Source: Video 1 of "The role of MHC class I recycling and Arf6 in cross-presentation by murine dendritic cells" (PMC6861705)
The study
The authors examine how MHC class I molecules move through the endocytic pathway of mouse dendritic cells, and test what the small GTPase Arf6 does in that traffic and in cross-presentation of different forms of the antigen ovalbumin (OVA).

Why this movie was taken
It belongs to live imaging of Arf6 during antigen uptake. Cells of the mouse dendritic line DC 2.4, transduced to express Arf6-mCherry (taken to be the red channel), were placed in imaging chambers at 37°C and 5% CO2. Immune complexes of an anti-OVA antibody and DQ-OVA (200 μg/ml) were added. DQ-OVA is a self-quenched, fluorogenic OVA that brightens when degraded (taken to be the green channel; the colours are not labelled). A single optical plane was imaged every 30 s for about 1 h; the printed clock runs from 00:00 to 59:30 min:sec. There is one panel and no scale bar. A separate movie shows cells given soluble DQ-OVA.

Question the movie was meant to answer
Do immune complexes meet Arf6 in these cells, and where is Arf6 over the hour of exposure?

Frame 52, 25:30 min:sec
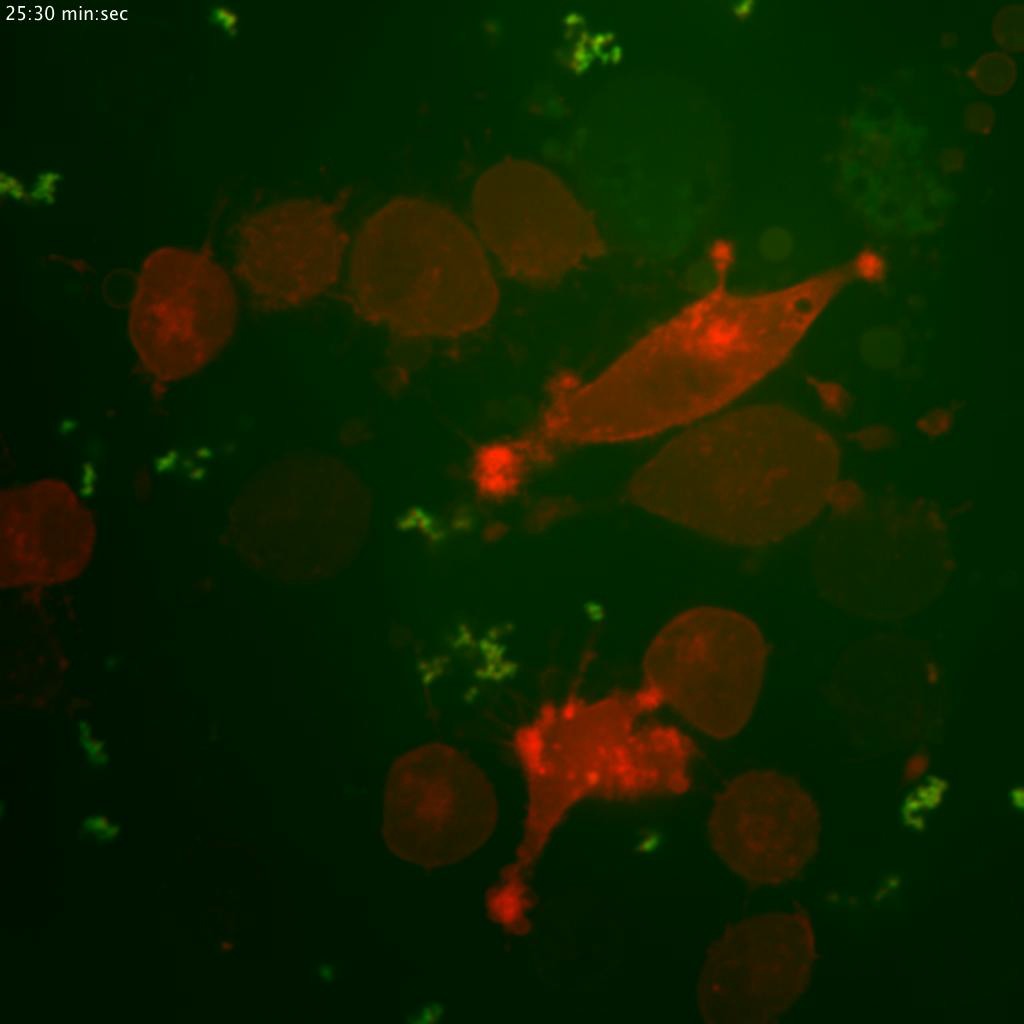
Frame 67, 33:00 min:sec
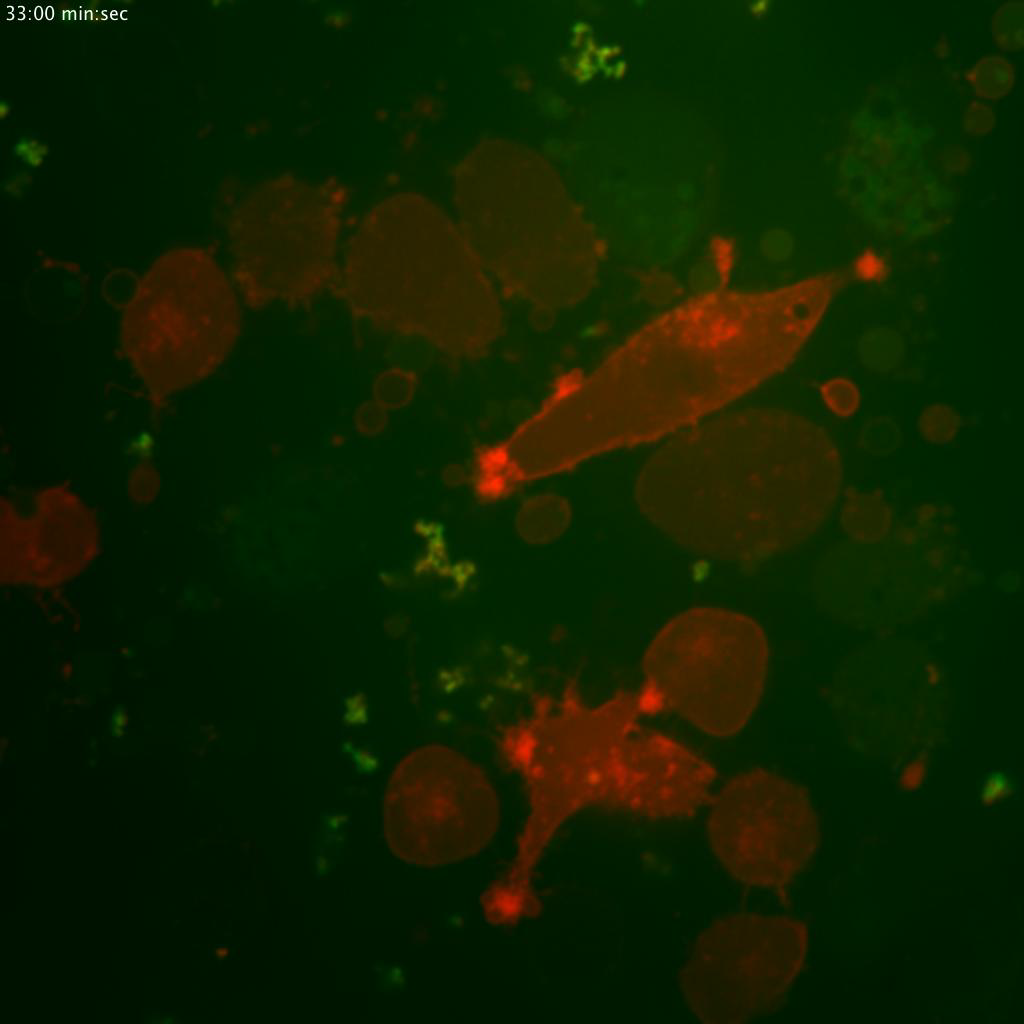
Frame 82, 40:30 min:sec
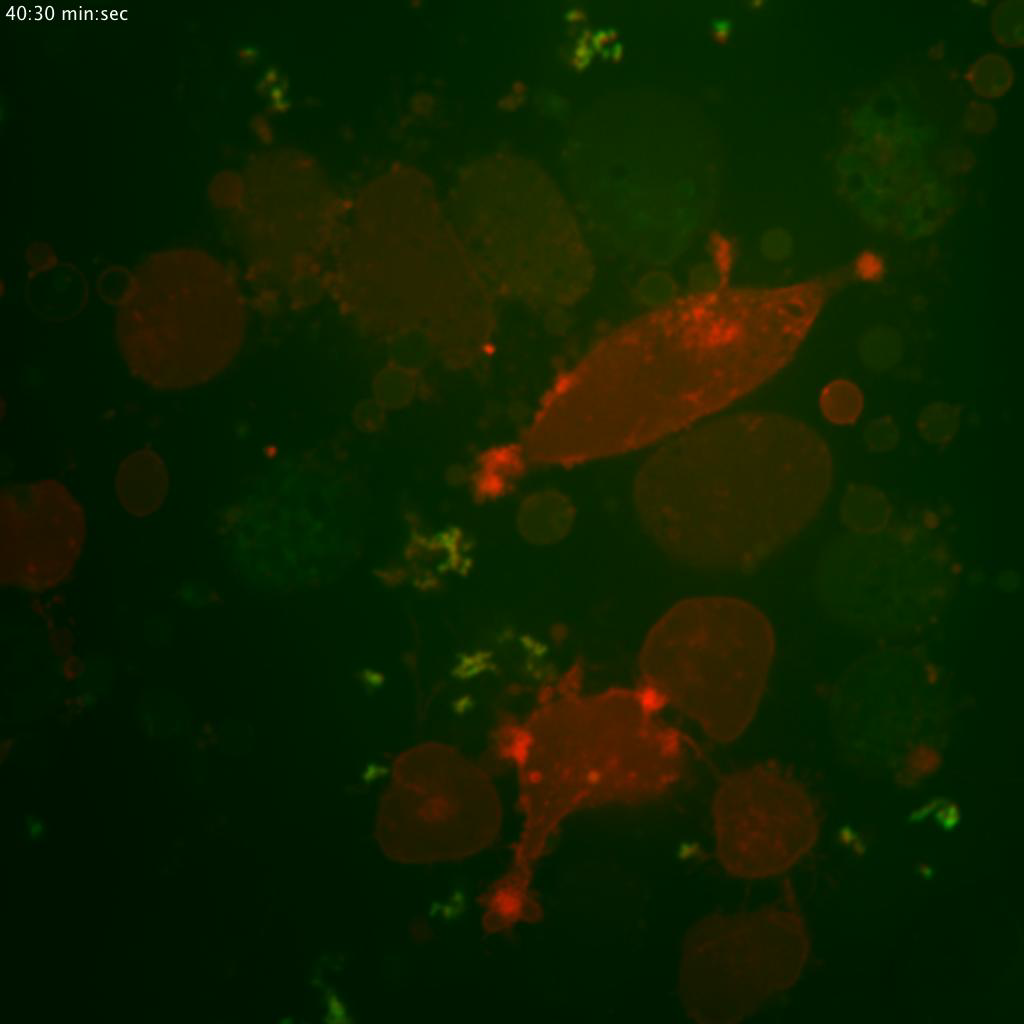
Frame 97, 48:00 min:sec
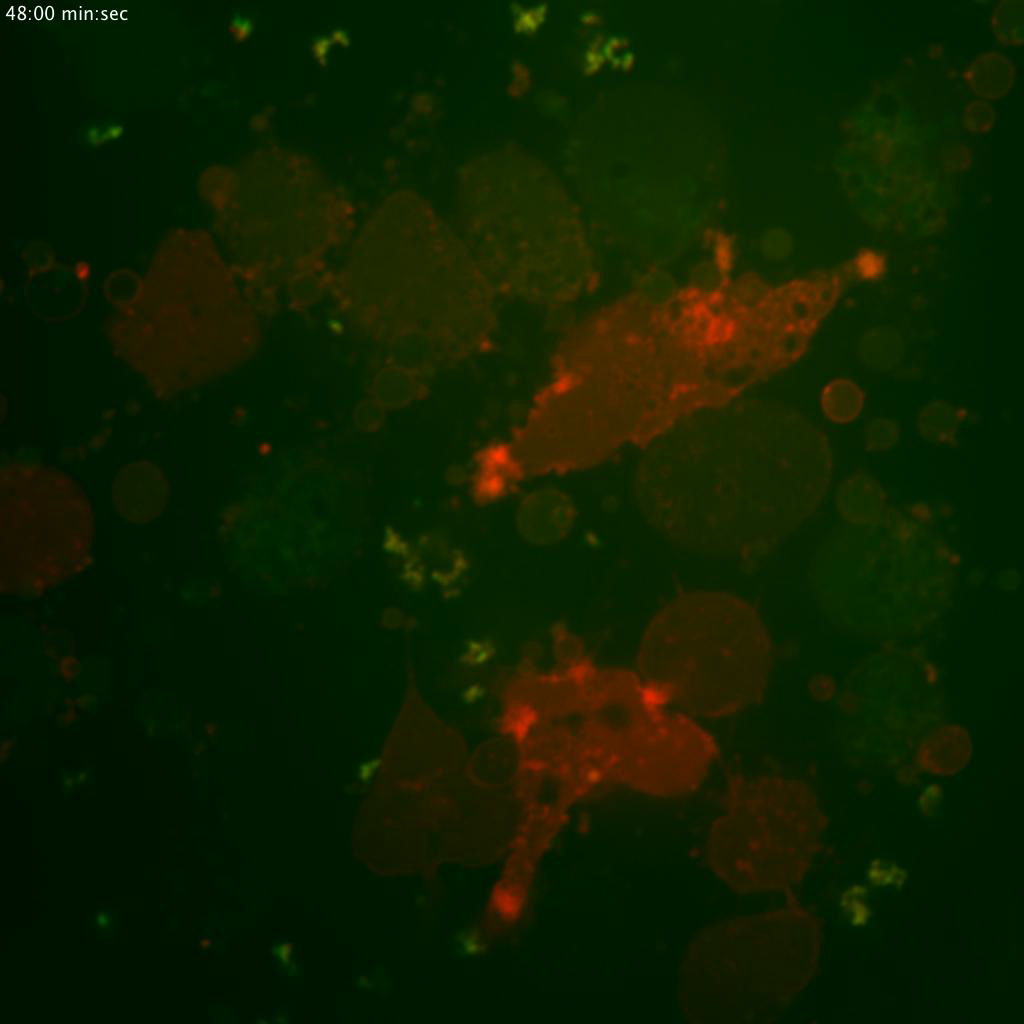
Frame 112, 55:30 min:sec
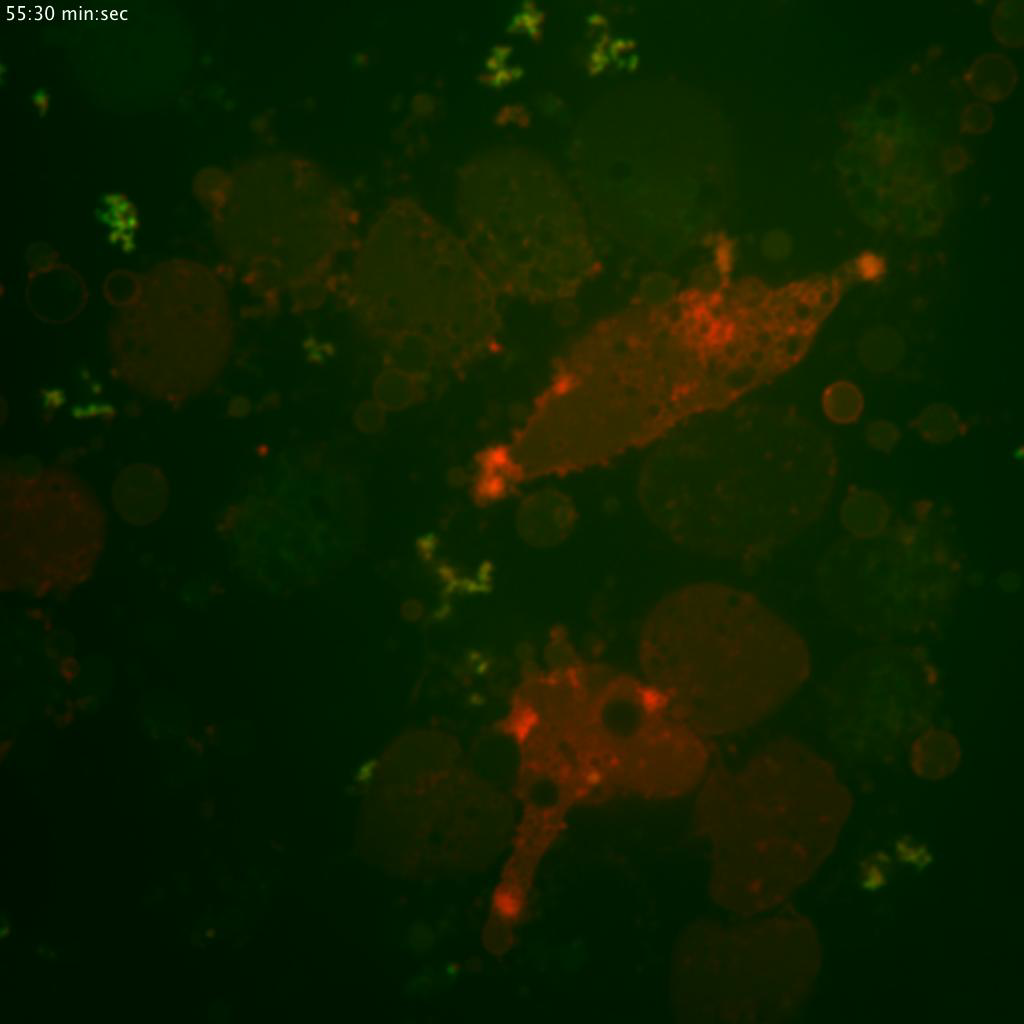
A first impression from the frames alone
Ruffled fronts collapse into long-lived, immobile Arf6 knobs, one first seen as a ring. Seen: the restless ruffled lobe condenses by about 22:00 into a knob with a dark centre, becomes two-lobed, and then barely moves to 59:30 while the body swells and withdraws. Comparable bright knobs mark the fixed corners of the spiky cell. Inference: these may be adhesion or podosome-like sites, stacked membrane, clustered vesicles, or a frozen cup, because an antigen clump sits just off the ring when it forms. They keep their Arf6 while central patches disperse in many cells, so they may hold a distinct, immobile pool. They also mark the end of ruffling before obvious swelling.

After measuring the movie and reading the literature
Failing cells' ruffles shrink into bright knobs
In the two brightest of about 16 cells, edges and processes labelled with Arf6 pull in to bright knobs, some of which then stay put while the cells around them round up, swell and bleb; piled-up membrane at retraction points is the likely but untested reason.

What cannot be tested comes first: there is no membrane, actin, adhesion or viability marker and only one plane. Adhesion, stacked membrane and death are therefore inferences, and a special Arf6 pool cannot be confirmed or excluded.

The knobs exist, in two of about 16 cells, the two brightest. In the larger, a ruffling lobe narrows to a compact spot whose red rises from 108 to 246 between frames 25 and 45, while total red in the front region stays roughly level. Similar spots form at its tip, flank and stalk, and at two corners and the process end of the spiky cell. Three of six template-matched knobs show no shift over the last 30 minutes; one corner clearly moves and two others change shape or shift slightly. "Immobile" holds for half.

The ring is a brief, shallow dip, and an equally deep hole appears earlier in the same lobe. The antigen clump stays 34 to 70 pixels away in all 14 frames sampled, and knob green is nearly that of the medium at formation. A frozen cup is very unlikely.

Cell state matters more. Across the field cells round, bleb and shed round vesicles, and several fill with green. The one cell with a usable outline contracts about 13% as its knobs form and then enlarges. Swelling follows knob formation there, but some neighbours were already failing. The likely account is that retracting membrane heaps up where injured cells still hold on. The cause of the injury is unknown.

The first reader's stronger idea, a pool that outlasts the centre, did not survive. From frame 45 six of seven knobs keep at least 0.90 of their signal against 0.68 to 0.76 at the centre, but from frame 60 knobs keep 0.88 to 0.98 and the centre 0.91 to 0.93.

Other movies give weak support. By eye, Videos 2, 3 and 6 lack the collapse. In a matched test fixed edge spots are 2 of 3 in the last quarter of Video 1, against 4 of 95 in Video 6 and 0 of 20 in Videos 2 and 3, but the numbers are tiny and the brightening arm did not discriminate.

The source passages, Figures 2, 9 and S6 and the review history do not mention the knobs. The nearest opened paper describes HeLa cells withdrawing from peripheral retraction-fibre tips. What remains new is only the Arf6 label in two failing dendritic cells: an ordinary result, useful as a caution when reading Arf6 movement in Video 1.

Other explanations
1) Selective long-lived Arf6 pool at adhesion/podosome-like sites: about 10%. For: from f45, 6 of 7 knobs keep >=0.90 against 0.68-0.76 for the centre. Against: from f60 the centre keeps 0.91-0.93, the same as the knobs. Deciding test, a membrane dye or FRAP, cannot be run. 
2) Clustered vesicles or central Arf6 redistributed to the ends: about 12%. For: knobs brighten as the centre fades, and the paper proposes such movement with ICs. Against: lobe red alone can account for the front knob; no stream seen at 30 s. Not excluded in one plane. 
3) Focus, shape or display effect: about 10%. A cell settling or lifting could bring thick tips into the plane; untestable without z. Against: registration shift <=0.2 px, little clipping, knobs stay bright as the body dims. The plane or channel setting does change near f5, before the event. 
4) Frozen cup or IC contact: about 3%. Against: 34-70 px gap in 14/14 sampled frames, no knob green at formation, knobs elsewhere without a clump. 
Late green in knobs (R-G slope 0.014 to 0.116 front, 0.041 to 0.20 tip) follows red over the cell; leaked-in protein binding or an mCherry photoproduct are untested.

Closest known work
Nearest opened: PMC10165398, detaching HeLa cells leave retraction fibres; tips stay in place in mitosis but slip with Accutase. Same: body withdraws from peripheral attachment points, some fixed, some slipping. Differs: HeLa, no Arf6, no injury. 
PMC4910015 (opened): caveolin-1 concentrates at retracting edges more than a myristoylated membrane marker, so selective enrichment there can occur. Differs: mitotic HeLa, caveolin. 
PMC5752838 (opened): review of membrane changes in programmed death, including swelling and cells that stay attached. No Arf6 knobs. 
Abstract only: PMC9950420, swellings on retraction fibres; PMC4370635, ARF6-driven ventral actin rosettes, dynamic and expanding; PMC4502309, ARF6 and Rab35 in zymosan phagocytosis. 
Left as new: only that the label is Arf6-mCherry and the cells are failing DC2.4 cells, in 2 cells of one movie.

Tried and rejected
Frozen cup rejected. Lateral drift and clipping rejected as the cause. Persistent-peak detector non-specific: 20 peaks in V6 against 10-14 in late Video 1. The matched edge-spot test had a fixed-spot signal but tiny numbers, missed the front knob, and its brightening arm did not separate the movies. My earlier argument that the front knob outlasts the centre compared unequal periods; over equal periods from f60 they match. Raw activity between movies is not comparable and ran higher in V6 (0.30) and V2 (0.13) than late Video 1 (0.09), a check. Watershed areas were erratic for most neighbours; the full-resolution version returned nothing. A check body regions were misplaced and redone. The tracker failed for the process end at the image border.

